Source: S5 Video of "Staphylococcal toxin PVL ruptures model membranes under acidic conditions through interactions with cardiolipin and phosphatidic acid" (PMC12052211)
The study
The authors examine how the secreted two-subunit leukocidin PVL acts on human macrophages and on model membranes, and follow S. aureus infection of cultured macrophages.

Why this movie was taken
To follow infection continuously rather than at preset time points. Wild-type THP-1 human macrophages (PMA-differentiated monocytes) were infected with wild-type S. aureus expressing GFP, at 10 bacteria per macrophage. No inhibitor is mentioned. In the general protocol, bacteria are added for 30 min, washed off, and lysostaphin is applied for 40 min before imaging. Green: bacteria (GFP). Red: LysoTracker Red, acidic organelles. Blue: Draq7, a DNA dye that enters cells whose plasma membrane is compromised. Grey: bright-field. Single panel, widefield live imaging, 24 frames. The caption says every 15 min, but the methods say every 30 min, so the interval is uncertain. No clock or scale bar is visible in the frames supplied.

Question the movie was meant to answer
Where are the bacteria relative to the LysoTracker signal and the macrophages, and how do the bacterial, LysoTracker and Draq7 signals change over time?

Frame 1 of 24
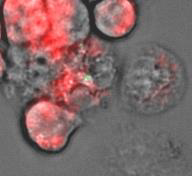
These macrophages have taken up few visible *S. aureus*, and they still keep acidic compartments and plasma membranes that exclude Draq7. A macrophage normally engulfs bacteria into a phagosome, which fuses with lysosomes while V-ATPase pumps in protons; acid, hydrolases and oxidants then attack the cargo. In other work, *S. aureus* often survives this acidic compartment and can replicate there. It can also make PVL, whose LukS subunit binds C5a receptors and recruits LukF to form a membrane pore. The movie tests whether bacteria stay in acidic compartments, and whether LysoTracker loss, a sign of failed acidification or lysosome damage, comes before Draq7 entry.

Here a small GFP focus lies against the LysoTracker-rich region of a macrophage in the central cluster, beside a smooth, rounded area that is possibly its nucleus, with a fainter focus nearby. Because lysostaphin should have killed exposed bacteria, these are probably internalised, though widefield overlap cannot prove they sit inside an acidic vacuole, and acid can dim GFP. The rounded neighbours hold abundant LysoTracker. The isolated, flatter cell has only sparse patches, which may reflect its thinness or early stress. No Draq7-stained nucleus is evident, so no cell shows clear membrane failure yet.

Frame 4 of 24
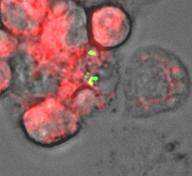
The internalised *S. aureus* are surviving and probably starting to multiply, while their hosts still keep acidic organelles and intact plasma membranes. The upper GFP focus brightens abruptly first, partly perhaps because focus shifted after the opening frame. The lower one stays faint, then becomes a bright, lobed clump that persists with bright-field focus fairly steady, so it is better evidence for growth. Over only three intervals, division could combine with renewed GFP synthesis, bacteria gathering together, or GFP recovering as a phagosome's pH rises.

The upper focus overlaps LysoTracker, as expected for bacteria in an acidic phagolysosome, whereas part of the lower clump shows GFP with little LysoTracker. Those bacteria may occupy a less acidic or damaged vacuole, or have escaped it, but strong GFP could mask weak LysoTracker. Nearby acidic compartments remain abundant, so any loss is local. The flat cell's LysoTracker now curves stably around a probable nucleus, favouring thin spreading over the early stress I suggested. No nucleus clearly takes up Draq7.

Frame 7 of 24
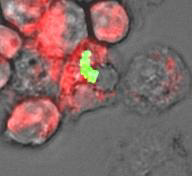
The *S. aureus* are now probably replicating inside this macrophage, and the host has not yet lost its acidic organelles or its membrane barrier. The separate GFP clusters enlarge over successive frames while keeping their relative positions, then close the gaps to form one curved mass covering roughly three to five times the earlier area. That steady, multi-site expansion favours division over the focus shift, GFP recovery or gathering I considered earlier, though bright GFP exaggerates the area and the uncertain interval prevents a reliable doubling time.

LysoTracker remains abundant around the mass, so growth does not require general lysosome collapse; in other macrophages, *S. aureus* starts dividing inside intact acidic vacuoles (PMC6050959). GFP now dominates the overlap, so I cannot tell whether the bacteria occupy one enlarged acidic vacuole, several adjoining ones or partly the cytosol; PVL damage at this stage is also unproven. The host stays sharply bounded, with no clear nuclear Draq7. The flat neighbour looks more granular and ragged by the end, perhaps from early retraction, but a focus change could contribute.

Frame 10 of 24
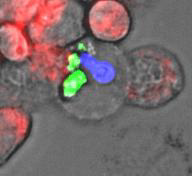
The infected macrophage has died lytically, losing its acidic organelles before its membrane barrier. Its abundant LysoTracker nearly vanishes within one interval, while its nucleus still excludes Draq7 and the cell is already rounding. Draq7 then enters as the cell becomes a pale, swollen balloon, and nuclear staining strengthens by frame 10. The stained round body supports the earlier guess that the smooth area was the nucleus; its extension may be a deformed lobe.

Lysosome rupture or collapse of the proton gradient could explain the LysoTracker loss. Small plasma-membrane pores that drain ions and ATP before admitting Draq7 could too, so the order does not prove lysosomal rupture started the death. Ballooning fits osmotic swelling through PVL or gasdermin D pores, neither shown here.

The *S. aureus* separate into clusters, and the larger one keeps expanding, so probable growth outlasts acidification and host integrity. Neighbours remain acidic and Draq7-negative; the flat cell rounds but keeps LysoTracker, so its raggedness probably reflected retraction rather than lysis.

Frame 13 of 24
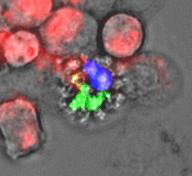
The dead macrophage now seems to be an open niche in which *S. aureus* disperses, while living neighbours close in on the remains. GFP bacteria first form one apparent mass, perhaps merged by defocus, then break into ragged clusters and extend into the lower part of the swollen ghost. Coccus-sized refractile grains multiply near the nucleus, then fan out around the GFP mass, still within the ghost's outline. They are probably bacteria with little or no detectable GFP, though host debris is possible. If so, GFP alone now underestimates growth; its own area no longer rises clearly.

The nucleus stays Draq7-positive and becomes more compact, as expected in a corpse. LysoTracker-rich structures from the adjoining macrophage now surround a small GFP focus beside that nucleus. This may be uptake of released bacteria or debris, although widefield overlap cannot exclude one cell lying over the other.

The flat neighbour, which touches the ghost, loses most of its LysoTracker area by frame 12 while still rounded, then turns thin and pale with only scattered acidic patches. Loss before flattening points to early injury rather than thinning alone, though focus varies here. No neighbour admits Draq7, so lysis has not visibly spread.

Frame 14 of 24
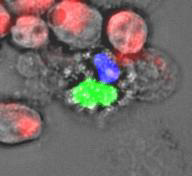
A second macrophage, the one that had reached in beside the corpse, now appears to be failing in the same order as the first. Its LysoTracker signal, including the structures surrounding the small GFP focus, almost vanishes in one interval, leaving a pale, granular, spread body with a rounded structure that may be its nucleus. That structure excludes Draq7, so acidity is lost before detectable membrane failure. Ingested *S. aureus* could have ruptured its phagolysosomes, or toxin released at the corpse could have drained ions and ATP from outside. Retraction of its acidic processes could contribute, but nearby cells keep strong LysoTracker, arguing against a general loss of dye or focus. Injury is therefore spreading, although Draq7 still marks only the first corpse.

The small GFP focus is no longer separate, so its fate is unclear. The main GFP mass fills in and covers about 1.7 times its previous area, a sharp rise after three intervals without clear change. Division over one interval may not explain all of it; bacteria packing together and grains brightening into detectable GFP could contribute. Refractile grains now lie where the acidic structures were. The rounded neighbour extends LysoTracker-positive material to the corpse's edge, perhaps probing it.

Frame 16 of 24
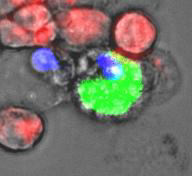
The second macrophage has now lost its plasma-membrane barrier. The rounded structure in its pale body stains faintly with Draq7 and then strongly one interval later, confirming it as the nucleus. Acidity was already lost before dye entry, repeating the first cell's order. This cell's body contains no obvious GFP mass, so heavy bacterial growth inside it was probably not needed. Secreted leukocidin such as PVL is a plausible cause, though a few ingested or GFP-dim bacteria could also have done it.

Meanwhile *S. aureus* around the first corpse roughly doubles its GFP area or more, curving alongside its nucleus and later overlapping it. GFP fills the zone where refractile grains lay, supporting the idea that many were bacteria. Division probably dominates, with spreading and GFP brightening contributing. GFP now overlaps LysoTracker at the edge of the rounded neighbour, but widefield blur means this could be contact rather than uptake. That neighbour remains acidic, with no visible Draq7 staining.

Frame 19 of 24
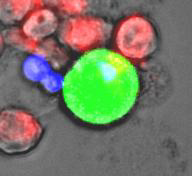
*S. aureus* has turned the first macrophage's remains into a packed bacterial reservoir. The GFP mass nearly closes its crescent within one interval, then fills out into a smooth sphere, almost doubling in area. Continued division is the likeliest cause, though saturated GFP hides cell density. The sphere is about as wide as the swollen ghost was, so residual host membrane may be confining the bacteria; a cohesive colony could also round up. The first nucleus remains visible through the GFP, but its Draq7 area falls by more than half, from DNA loss, defocus or partial masking.

The second corpse's Draq7 signal extends early into a joined second lobe, then stays stable, probably a deformed or bilobed nucleus that becomes fully stained.

The flat neighbour, pressed against the mass, fades to a pale body with only traces of LysoTracker, yet shows no Draq7, so it is losing acidity gradually rather than in one step. The rounded neighbour and the one beside it keep strong LysoTracker although they also border the bacteria, so contact does not harm every macrophage equally. Another cell extends a LysoTracker-poor process beside the second corpse, perhaps probing debris. GFP–LysoTracker overlap persists and widens at the rounded neighbour's border, without clear evidence of uptake.

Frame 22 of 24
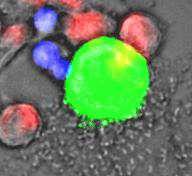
A third macrophage dies, the flat neighbour loses its last acidic signal, and extracellular *S. aureus* then carpets the dish. The third victim, which lay behind the second corpse without visibly touching the GFP mass, had strong LysoTracker at frame 19. One interval later it is grey, with a trace of Draq7, and its nucleus stains strongly by frame 21. Acidity loss and first dye entry fall within one interval, so their order is unresolved. The cells grouped around it also lose most of their LysoTracker by frame 21, though some may have moved away. Diffusible leukocidin is plausible, but unseen ingested bacteria could also have killed it. The flat neighbour is now a faint outline, still without clear Draq7.

The sphere enlarges modestly and stays smooth until frame 21. By frame 22 its lower edge is ragged and coccus-sized grains cover the adjacent dish, too suddenly for local division alone. They lie about as densely far from the sphere as close to it, so bacteria arriving or settling from beyond the field explain the carpet at least as well as a leak from the reservoir. Most grains show no detectable GFP.

The first nucleus's Draq7 dwindles and is gone by frame 21. DNA breakdown or defocus fits better than masking, because the second corpse's Draq7 stays visible where GFP overlaps it. The rounded neighbour remains acidic, and its LysoTracker overlaps a deeper part of the mass, perhaps as it spreads over it.

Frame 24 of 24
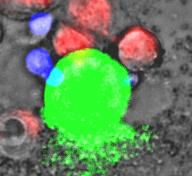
*S. aureus* now grows outside the host remains as an extracellular colony. GFP specks appear among the grains at frame 23 and become a dense apron around the sphere's lower edge by frame 24, confirming that many grains were bacteria. Overflow from the sphere, division, GFP brightening and bacteria settling from elsewhere probably combine, and the focus shift may contribute. The sphere does not shrink, and grains also appear on the opposite side of the living neighbours, so emptying of the reservoir cannot explain the whole carpet.

The flat neighbour has become a smooth, featureless ghost that the grains surround. A small Draq7-positive body appears at frame 24 between this ghost and the sphere. It could be the flat cell's nucleus, finally stained long after LysoTracker was lost, or DNA displaced from the first corpse. The first nucleus has not returned, consistent with DNA breakdown, possibly by secreted staphylococcal nuclease, which this movie does not report.

The rounded neighbour loses its overlap with the sphere and then draws away with its LysoTracker intact, favouring contact or overlying spread over uptake. The macrophage standing apart develops a large round vacuole or bleb and its LysoTracker shrinks to a fainter crescent; it may be injured, but still excludes Draq7. Acidity therefore fails cell by cell, and PVL's role remains untested here.

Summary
Macrophages trap *S. aureus* in compartments acidified by V-ATPase, but here the bacteria survive, multiply and outlast their host. Three companion infection movies, also captioned 15 min, carry clocks showing 30 min per frame, so 30 min is probably right here; the times below assume it and would halve at 15 min.

Small GFP foci beside acidic organelles grow three- to fivefold between frames 4 and 7 (to 3 h) while the host remains acidic and excludes Draq7. The host loses LysoTracker within one interval (frame 8, 3.5 h), then balloons and admits Draq7 (frame 9, 4 h). A second macrophage loses acidity at frame 14 (6.5 h) and is strongly Draq7-positive by frame 16 (7.5 h). A third dies between frames 19 and 21 (9–10 h). The flat neighbour declines slowly, from partial LysoTracker loss around frame 12 to a smooth ghost at frames 23–24.

Bacteria fill the first corpse, forming a sphere by frame 19 (9 h). From frame 22 (10.5 h), extracellular bacteria carpet the dish, and GFP spreads beyond the sphere by frame 24 (11.5 h).

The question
The movie answers it partly. Early GFP overlaps or abuts LysoTracker within one macrophage (frames 1–7), but widefield imaging cannot show whether bacteria occupy acidic vacuoles, damaged vacuoles or cytosol. In other macrophages, *S. aureus* can begin replicating in intact acidic vacuoles without its toxin regulators (PMC6050959). By frame 24 many bacteria are extracellular.

The sequence over time is clearer. GFP expands before host lysis, LysoTracker collapses, Draq7 follows one interval later, and GFP continues expanding. The second macrophage repeats acid loss before dye entry; the third does not resolve the order. Only some neighbours retain LysoTracker throughout. In the companion movie of purified PVL, LysoTracker-positive area falls about 60% in 15 min, before most nuclei take up Draq7, against about 10% in untreated cells, so external toxin can reproduce the order. Here that does not establish lysosomal rupture or PVL as the cause.

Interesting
1. Macrophages without obvious GFP masses die, while some touching the bacteria survive. This could reflect diffusible toxin and differing receptor levels; PVL killing of THP-1 macrophages depends on C5aR1 (PMC10053445). In companion movies (one field each), Draq7-positive nuclei peak at about 6 h with wild-type bacteria and 7.5 h with ΔPVL, so loss of PVL appears to delay death, not prevent it. Confidence is moderate for the pattern, low for the cause. Add filtered supernatants and measure C5aR1 in each cell before infection.

2. Bacteria round into a sphere about as wide as the ghost. Host membrane may briefly confine them, but colony cohesion could produce the same shape, and compact masses also form in the ΔPVL companion movie. The late carpet is nearly even with distance, so it need not come from the sphere. Confidence is moderate for the shape, low for confinement. Label host membrane and bacterial matrix, image confocally, and track where the first grains appear.

3. The first corpse's Draq7 signal fades while the second's persists despite GFP overlap, which argues against simple masking. Staphylococcal nuclease may digest the DNA; defocus or displacement are alternatives. In companion infections Draq7 also declines widely after the wave of death, but it keeps rising with purified PVL alone over 4 h, so fading may need bacteria or more time. Confidence is low. Compare nuclease mutants using a pre-labelled host nucleus and three-dimensional imaging.

